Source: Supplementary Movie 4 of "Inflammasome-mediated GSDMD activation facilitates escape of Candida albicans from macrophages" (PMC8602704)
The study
The authors infect mice and cultured macrophages with the fungus Candida albicans and test what inflammasome caspases (caspase-1/11), the pore-forming protein GSDMD and fungal factors do in the encounter between fungus and macrophage.

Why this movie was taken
It compares mouse bone marrow-derived macrophages that are wild type (top row) or lack caspase-1 and caspase-11 (Casp1/11-/-, bottom row). Both were given wild-type C. albicans, added as serum-opsonised yeast at 10 fungal cells per macrophage. Left panels: merge of brightfield and propidium iodide (PI). Right panels: PI alone. PI (red) is a dye that cannot cross an intact plasma membrane, so it marks cells whose membrane has lost integrity. 20x dry lens; the legend states one image every 5 min for 6 h. No clock or scale bar is seen in the first and last frames, and the file has more frames than that interval would give, so the time per video frame is unsure.

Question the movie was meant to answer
How do the fungus and the macrophages behave over time, when and in how many cells does PI signal appear, and does either depend on macrophage caspase-1/11?

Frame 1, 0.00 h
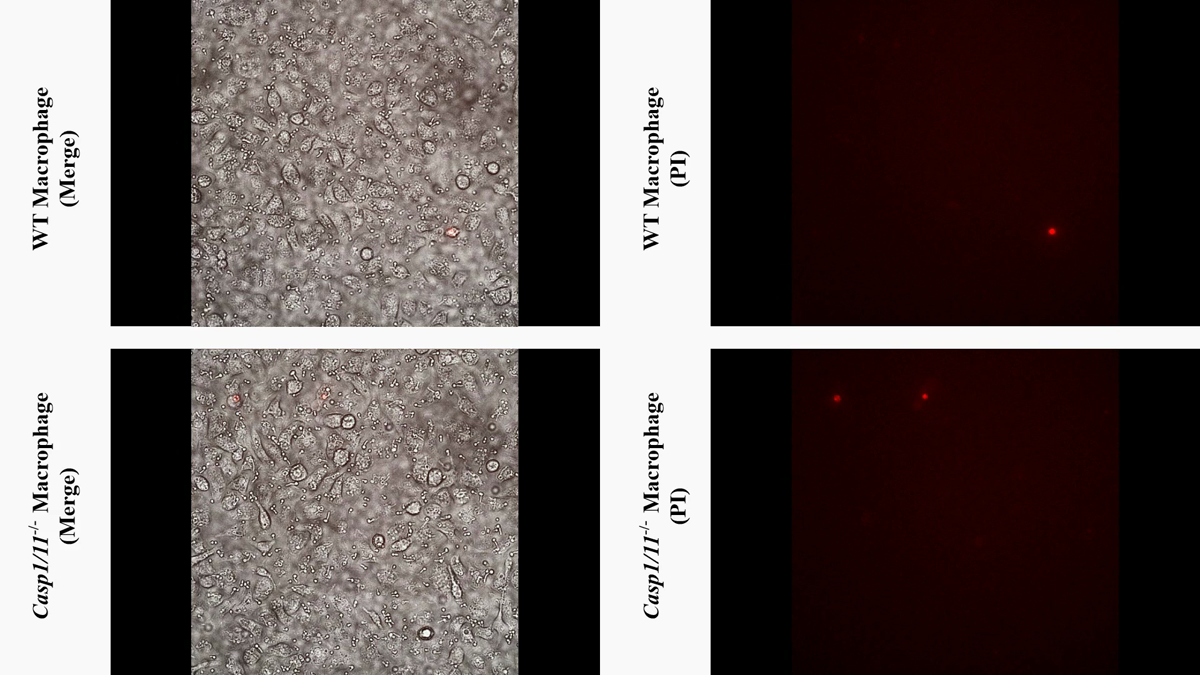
Macrophages and *Candida albicans* are in their first contact, and nearly every macrophage membrane still holds. In both genotypes the macrophages lie as a dense layer of spread, elongated and rounder cells, with small yeast scattered over and among them. Most yeast are round or budding, but some already carry a short rod-like projection, so germination has begun in both layers and some contact time probably preceded this image. No long hyphae are present. At this magnification, I cannot tell which yeast are already inside.

Serum opsonins normally help macrophages bind and engulf yeast through complement and Fc receptors. From other work, engulfed C. albicans can switch to hyphae, which stretch and damage the phagosome and secrete the toxin candidalysin. Candidalysin can activate NLRP3 and caspase-1 through potassium efflux [PMC6189146]; caspase-1 matures IL-1β and cleaves GSDMD, which caspase-11 can also cleave. GSDMD pores make the plasma membrane leaky, letting PI reach nucleic acids. Macrophages lacking both caspases test how much membrane failure needs this route, rather than direct hyphal damage or another death pathway, and whether its loss alters fungal growth.

One bright PI-positive spot appears in the wild-type field and two in the Casp1/11-/- field. These are probably cells that died during culture, handling or earliest contact, so they set a similarly low baseline and say nothing yet about caspase dependence.

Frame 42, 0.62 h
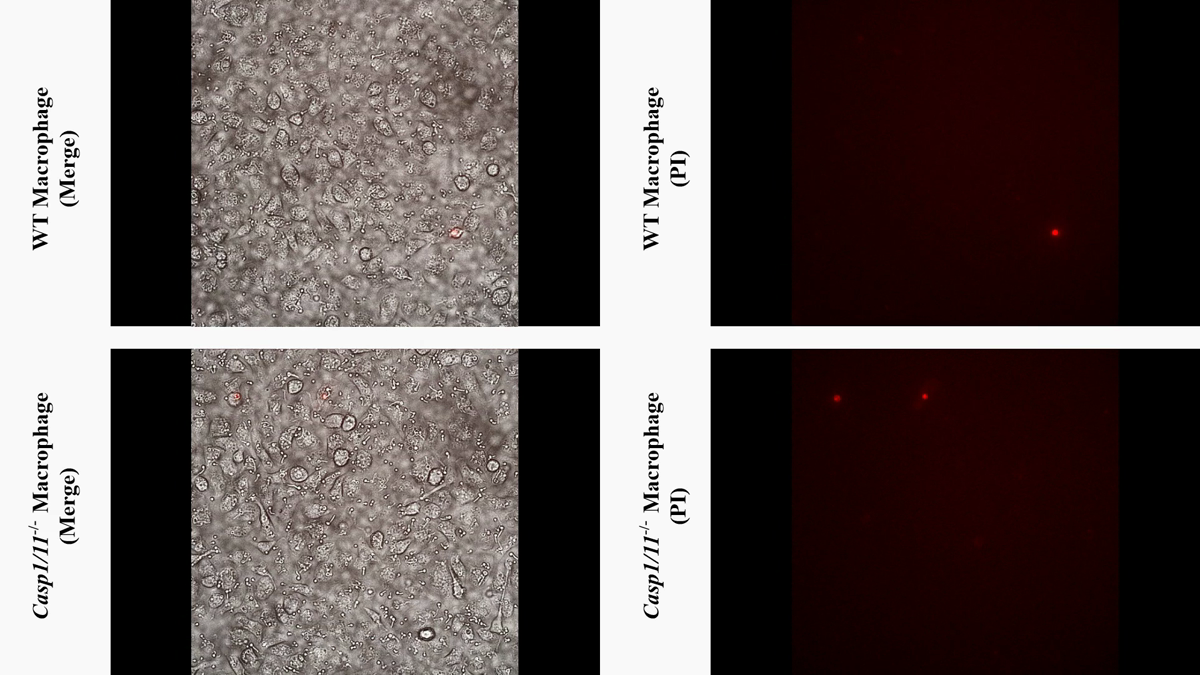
Macrophages of both genotypes are moving and handling yeast while keeping their membranes intact. Several have shifted or changed shape, including a Casp1/11-/- cell that now extends a long thin process. Yeast look somewhat more gathered into clusters over macrophage bodies, with fewer lying singly between them. This fits capture and uptake of opsonised yeast, which probably relies on actin-driven membrane extension, but a small focus change contributes and I cannot separate engulfed from attached fungi. *Candida* is germinating in both layers: more yeast now bear short rod-like germ tubes, and some have lengthened, but none is yet a long hypha.

PI still marks only the original spot in the wild-type field and the two in the Casp1/11-/- field. No further macrophage has become permeable, so neither early handling of the yeast nor a short germ tube has yet breached a membrane here, and no caspase dependence shows.

The first image is held until just after 0.51 h, so these changes span only two imaging intervals for the wild-type cells and one for the knockout. The labels therefore overstate the time these cells have had.

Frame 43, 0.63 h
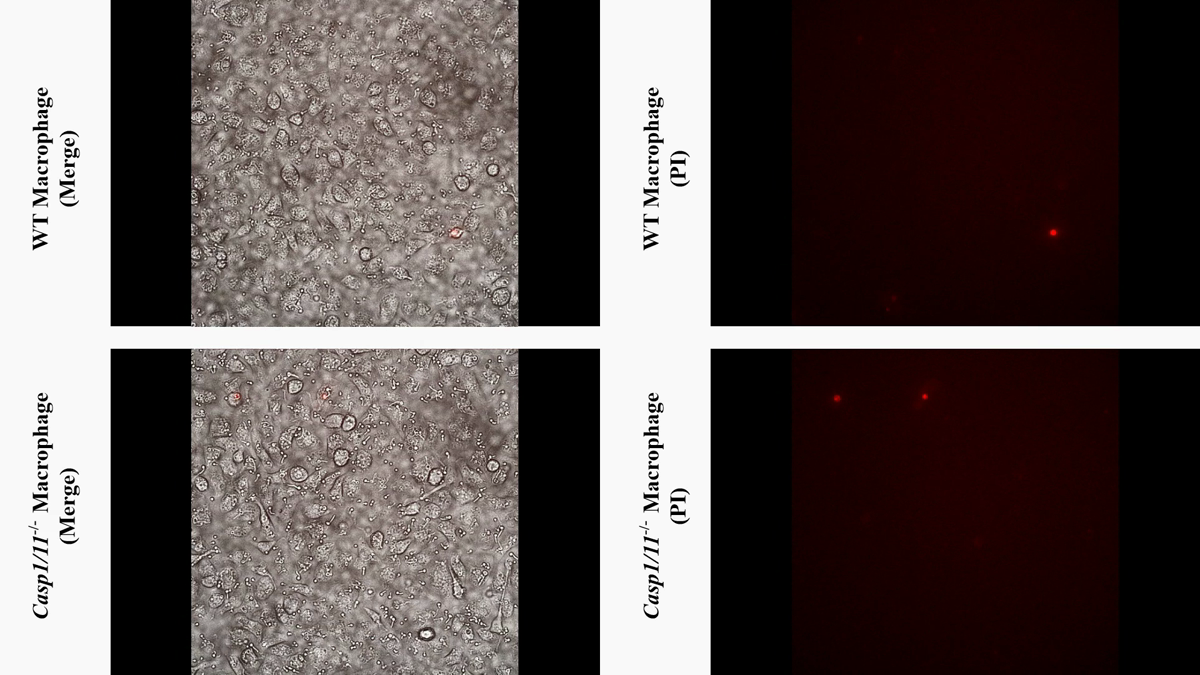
A little PI has appeared at two new places among the wild-type macrophages. Two faint, closely spaced spots lie near the lower edge of the field, and an even weaker haze lies over a sharply outlined, rounded macrophage just above the cell that was positive from the start. Both are far dimmer than that cell. They could be macrophages just beginning to leak, since PI brightens as it enters and binds nucleic acid, and GSDMD pores could admit it this way. A dead cell or fragment drifting toward focus, or dead yeast taking up the dye, would look similar. Only persistence and brightening would favour dying macrophages.

The Casp1/11-/- macrophages show no new PI-positive cell, but two faint sites are too little to suggest caspase dependence. Most macrophages in both fields still exclude PI.

The wild-type PI panel has advanced while its merge and the Casp1/11-/- panels have not, so small timing differences between genotypes should not be trusted.

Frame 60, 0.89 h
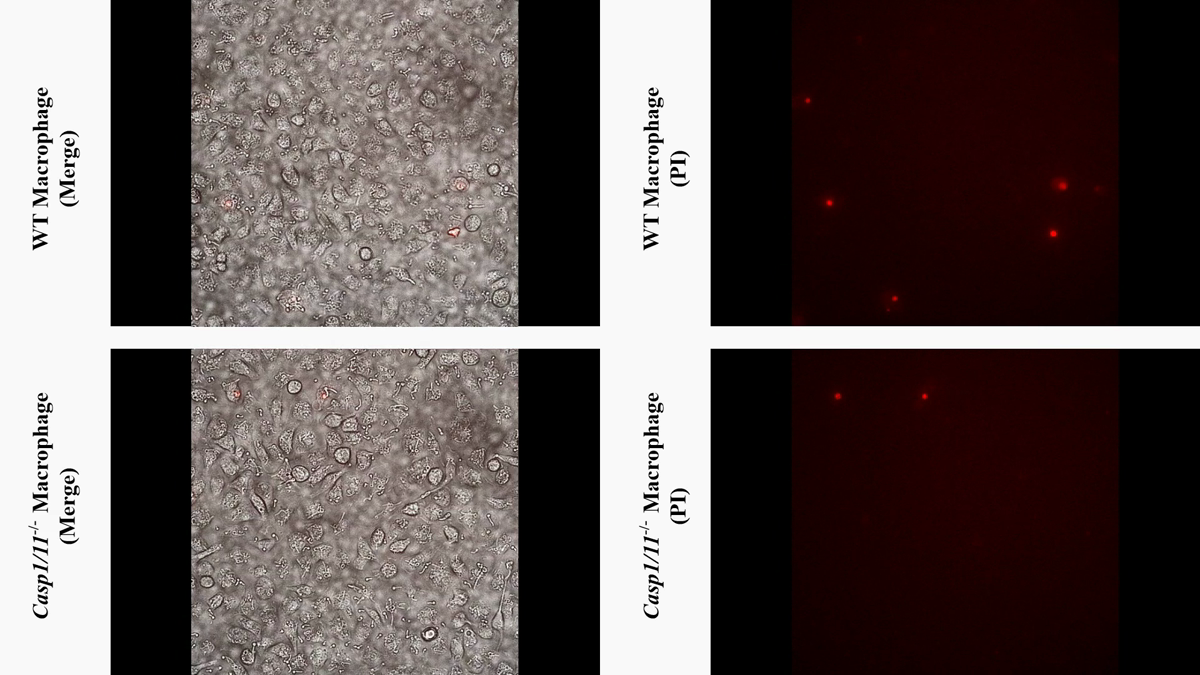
Wild-type macrophages have begun to lose membrane integrity one by one, while the Casp1/11-/- layer still excludes PI apart from its two original spots. The dim site near the lower edge has persisted and brightened over a macrophage crowded with yeast, so it now looks like a leaking cell rather than drifting debris. Clear PI signal has appeared at three more wild-type sites, with a dim one beside the right edge. One is the rounded macrophage with the earlier weak haze; it had a sharp outline that has since faded, as expected if a leaky cell loses contents and optical contrast.

This scattered onset suggests that each cell crosses its own threshold, probably set by fungal load or phagosome damage. GSDMD pores opened through caspase-1/11 could explain the genotype difference, but about four new positives among many cells make it only a hint. Most wild-type macrophages remain intact. *Candida* now bears longer germ tubes, rods projecting from round yeast, among macrophages of both genotypes. Germ-tube stress on phagosomes is therefore a plausible trigger, whereas piercing by long hyphae is unlikely because none is evident.

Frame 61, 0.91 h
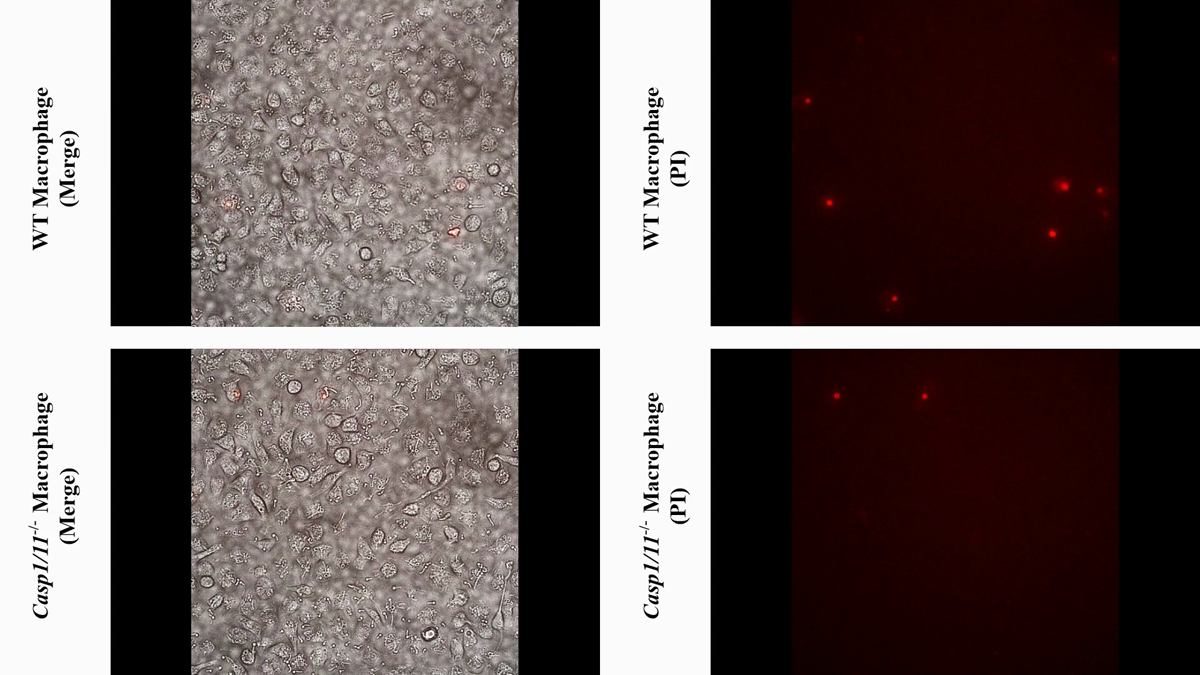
Another wild-type macrophage is probably losing its membrane barrier: PI that was barely detectable near the right edge of the field is now clear, with a fainter site beside it and another dim one higher along the same edge. Progressive brightening fits dye entering and binding nucleic acid, but the faint sites still need to persist. The wild-type layer now has about nine PI-positive sites, dim ones included. The wild-type merge has barely changed, so it lags the PI panel again and I cannot judge these cells' fungal load.

Casp1/11-/- macrophages still show only their two original PI-positive spots. The widening gap is compatible with caspase-1/11-driven GSDMD pores, but the numbers remain small.

Germ tubes look similar among macrophages of both genotypes, so *Candida* has begun filamenting without needing host caspase-1/11. Similar-looking germination alongside so little Casp1/11-/- leakage suggests that early filamentation alone rarely breaches the membrane.

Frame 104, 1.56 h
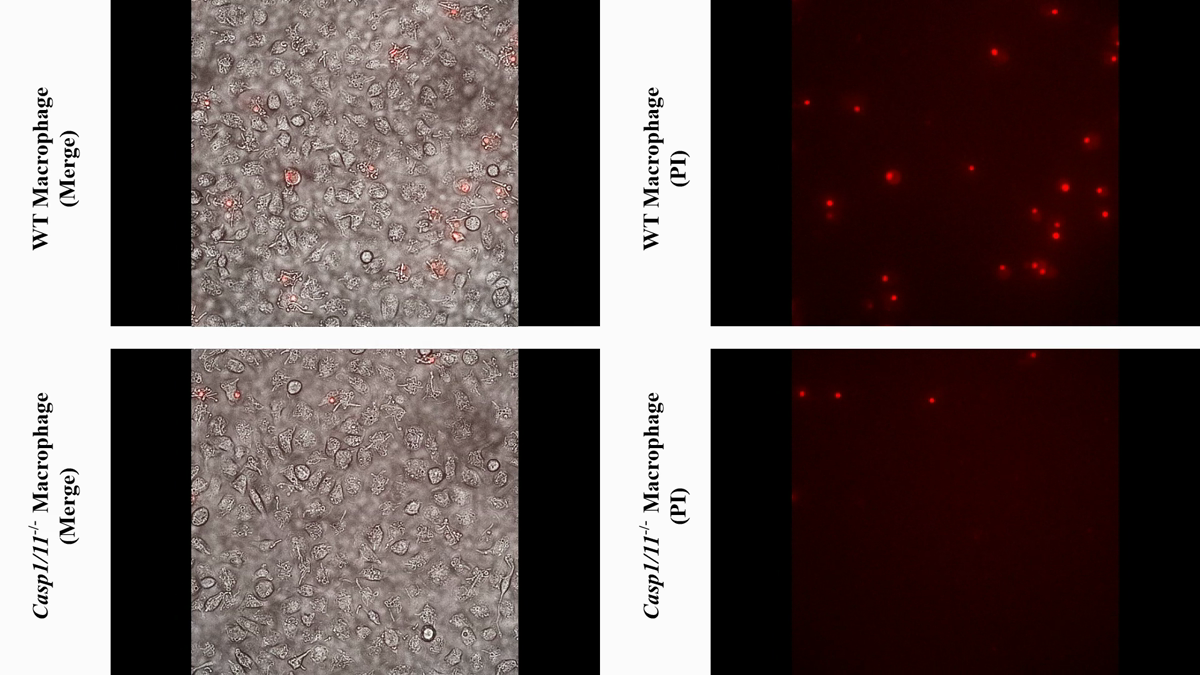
Membrane failure has spread through the wild-type macrophages in a burst: PI-positive sites rise from about nine to 23, and most appear between 1.24 and 1.45 h after a slow start. The faint right-edge sites persisted and brightened, so those cells were leaking. Several new sites begin as a dim haze and resolve into a bright compact spot, as expected when dye enters a permeable cell and concentrates on nuclear DNA.

Casp1/11-/- macrophages are now failing too, but far less often, with two clear new positives and a faint one at the edge. Rod-like germ tubes are plain among both genotypes, so the fungus faces the two hosts in a similar form. This strengthens the case that caspase-1/11, probably through GSDMD pores, drives most early leakage, while a minority of cells die without them.

Some wild-type positives lie close together, perhaps through shared fungal load or spreading damage; the frames cannot say which. Most wild-type macrophages still exclude PI.

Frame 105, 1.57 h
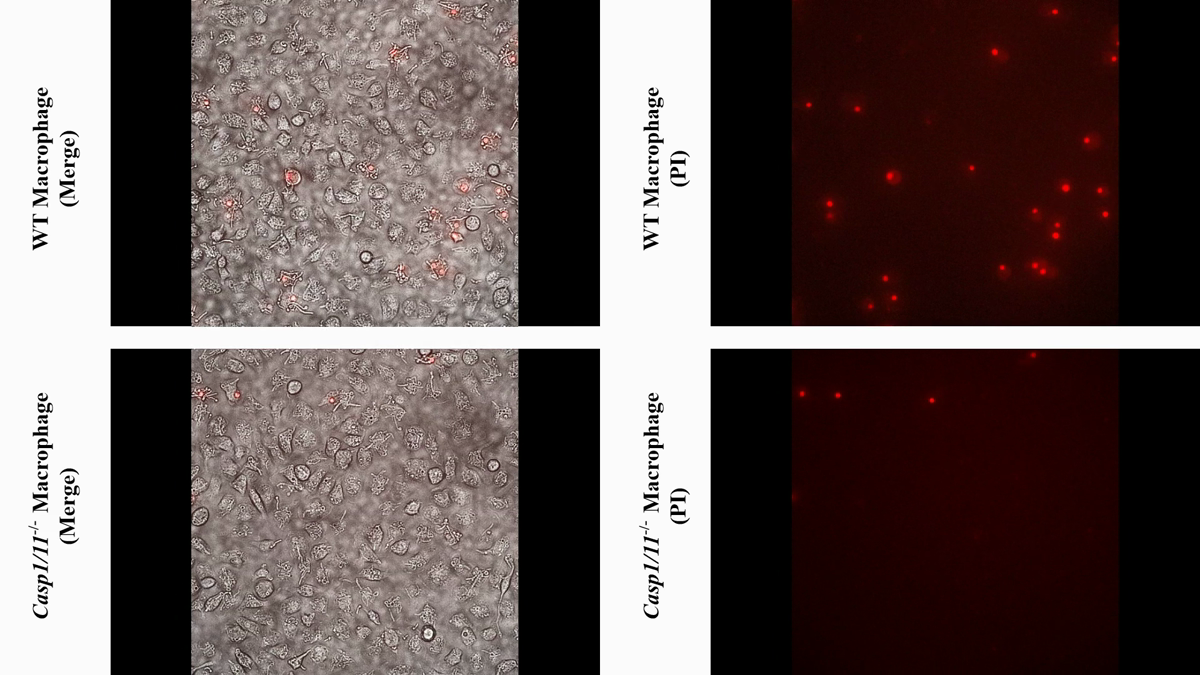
One more wild-type macrophage has crossed from slight to clear leakage: near the lower edge, beside two cells already positive, a dim PI haze has become a compact bright spot with a faint halo. This repeats the haze-to-spot sequence seen earlier, as expected when dye enters through a failing membrane and collects on nuclear DNA. A dim spot beside another positive cell has also strengthened slightly. A very faint site in the upper part of the layer is still too weak to call.

No wholly new wild-type site appears, so leakage is progressing in cells already failing rather than starting in fresh ones. Casp1/11-/- macrophages show no new PI signal, but neither of their panels has advanced, so this step adds no evidence on caspase dependence. The wild-type merge has advanced by one image, in which macrophages change shape slightly; that is too short to link the brightening to germ-tube growth.

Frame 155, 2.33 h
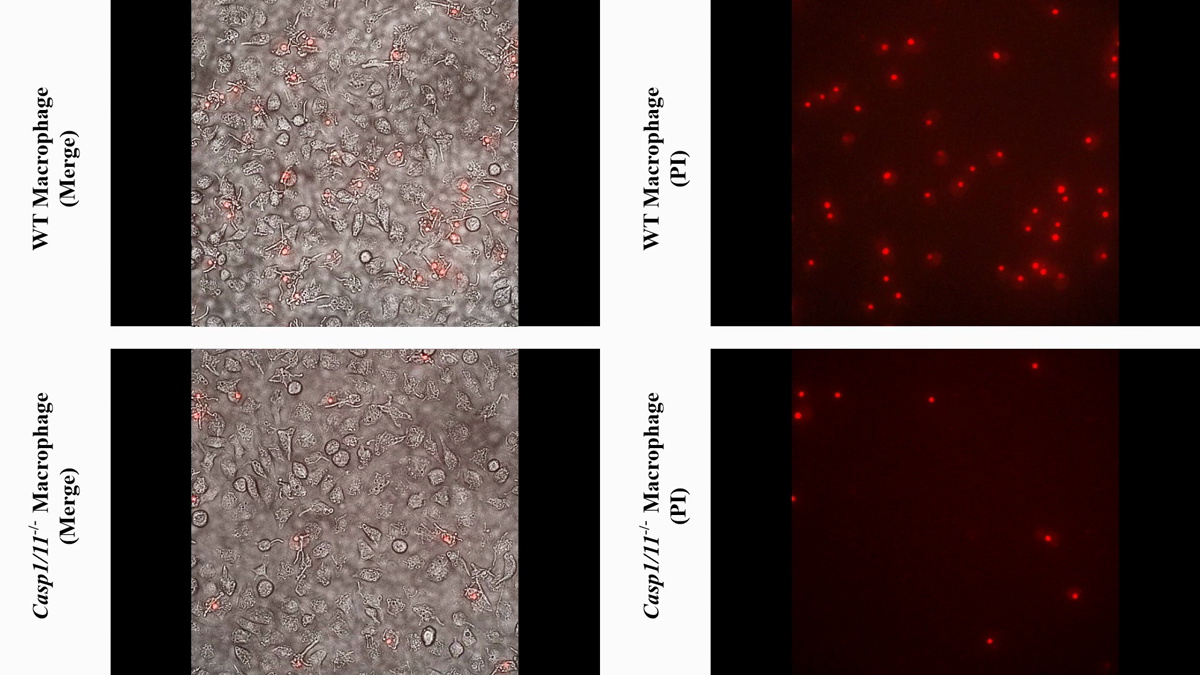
Membrane failure keeps spreading through the wild-type macrophages: PI-positive sites nearly double to 43-44, with a clear rise by 1.83 h and steady additions since. The faint upper site I could not call at 1.57 h has become a distinct spot, so that cell was leaking. A few hazes persist for several images without condensing, perhaps slow leakage or cells out of focus.

Casp1/11-/- macrophages now fail more often too, from about five sites to nine or ten, appearing from about 1.85 h. Their merge shows three more positives absent from the PI panel, which runs about three images behind it, so that panel overstates the genotype gap. Allowing for the lag, the gap is still more than threefold.

*Candida* filaments have lengthened in both genotypes, and several new Casp1/11-/- positives lie beside them. Hyphal stretching, candidalysin or another death pathway could explain this later, caspase-independent damage; in other work candidalysin lyses macrophages independently of the inflammasome [PMC6189146]. Similar filamentation alongside unequal leakage still supports caspase-1/11 as the main early driver, probably through GSDMD.

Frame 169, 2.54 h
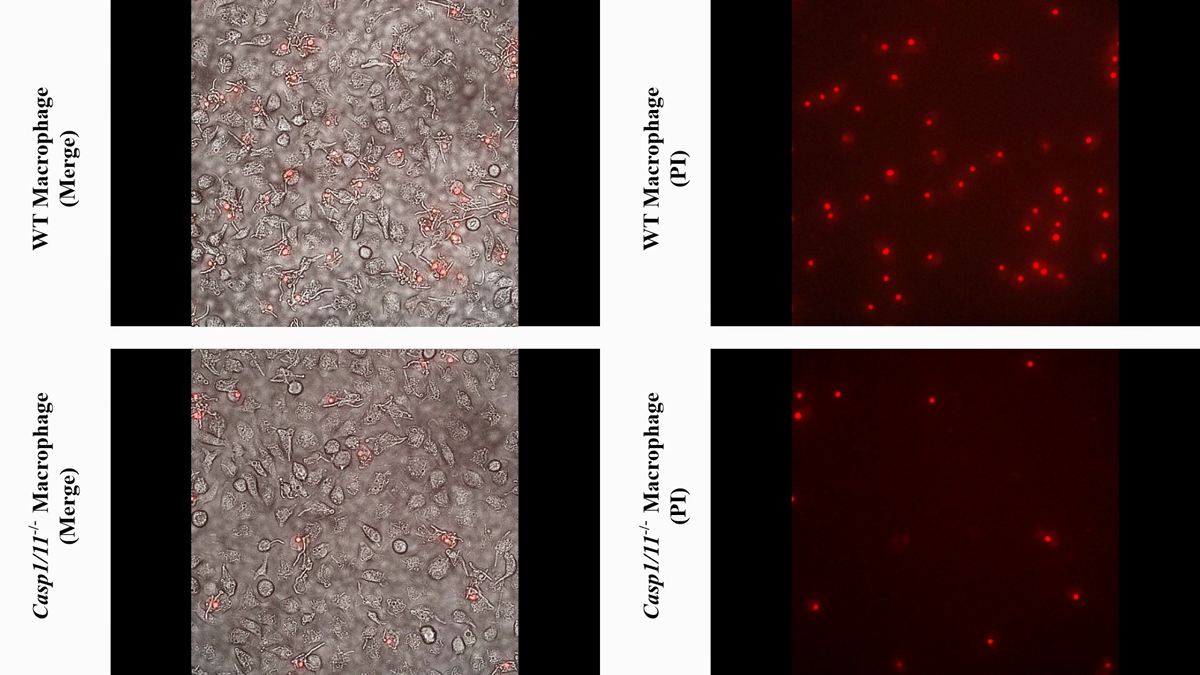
Membrane failure now adds about as many Casp1/11-/- macrophages as wild-type ones, though far fewer have failed overall. Three Casp1/11-/- sites that the merge already showed at 2.33 h have become clear in the PI panel, confirming its lag, so their apparent rush belongs partly to the earlier interval. One passes from dim at 2.43 h to a compact spot by 2.51 h, so these cells can follow the same haze-to-spot sequence without caspase-1/11. Their PI panel now has about 12 clear sites and one faint haze, and the merge adds one or two more. Most new positives lie with *Candida* filaments, which suggests hyphal damage, candidalysin or another death pathway, but proximity does not prove the cause.

Wild-type macrophages gain about two or three sites, one still a dim haze, reaching the mid-forties. An older haze has condensed into a spot, so at least one persistent haze was a slowly leaking cell. The slowdown may mean the most susceptible cells have already failed, but the interval is short and many macrophages remain intact.

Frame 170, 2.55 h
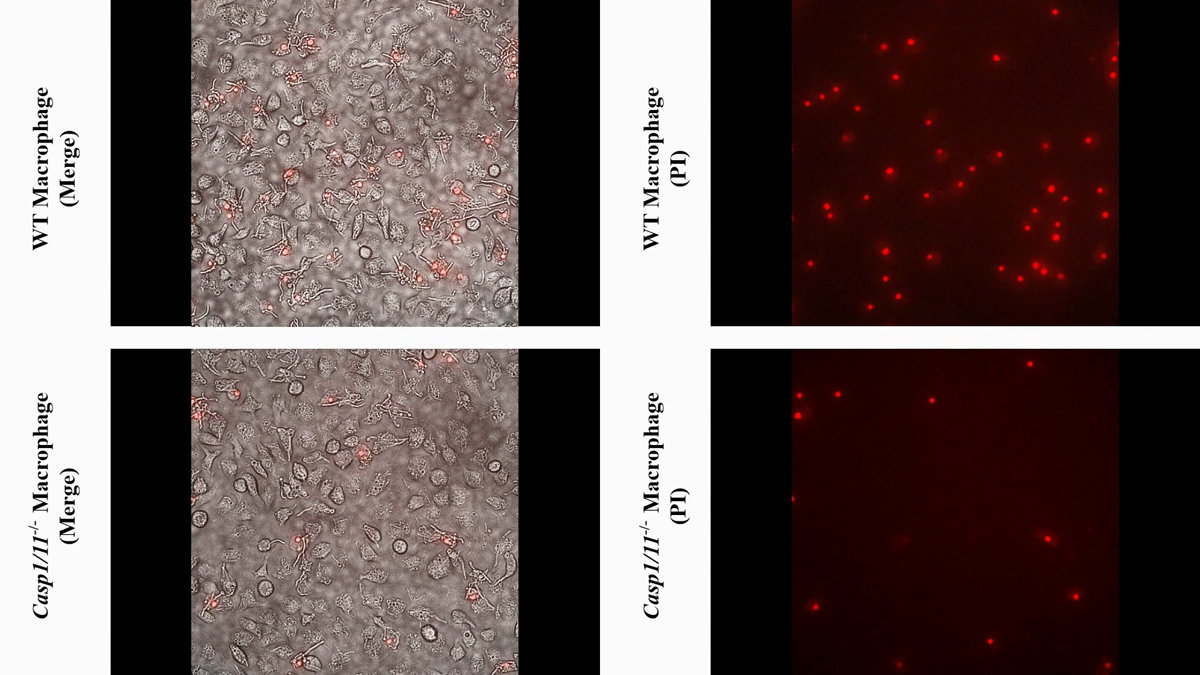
One wild-type macrophage has moved further into membrane failure. The dim haze noted at 2.54 h, toward the right side of the layer, is now brighter and more compact, as expected when dye keeps entering and collects on nuclear DNA. A new, very faint PI site has appeared close to the upper right edge, just inside a long-standing group of positives. It may be another cell beginning to leak, but it needs to persist. No definite new wild-type site appears.

Two cells that are already PI-positive have shifted slightly while their neighbours stayed put, so this is not stage drift. Growing filaments may be pushing dying cells or their nuclei, but the wild-type merge has not advanced and cannot confirm that.

The Casp1/11-/- PI panel is unchanged, although the merge has advanced: intact cells change shape, and PI looks stronger at one filament-associated cell not yet marked in the PI panel. This fits continued caspase-independent leakage, but adds nothing on relative rates.

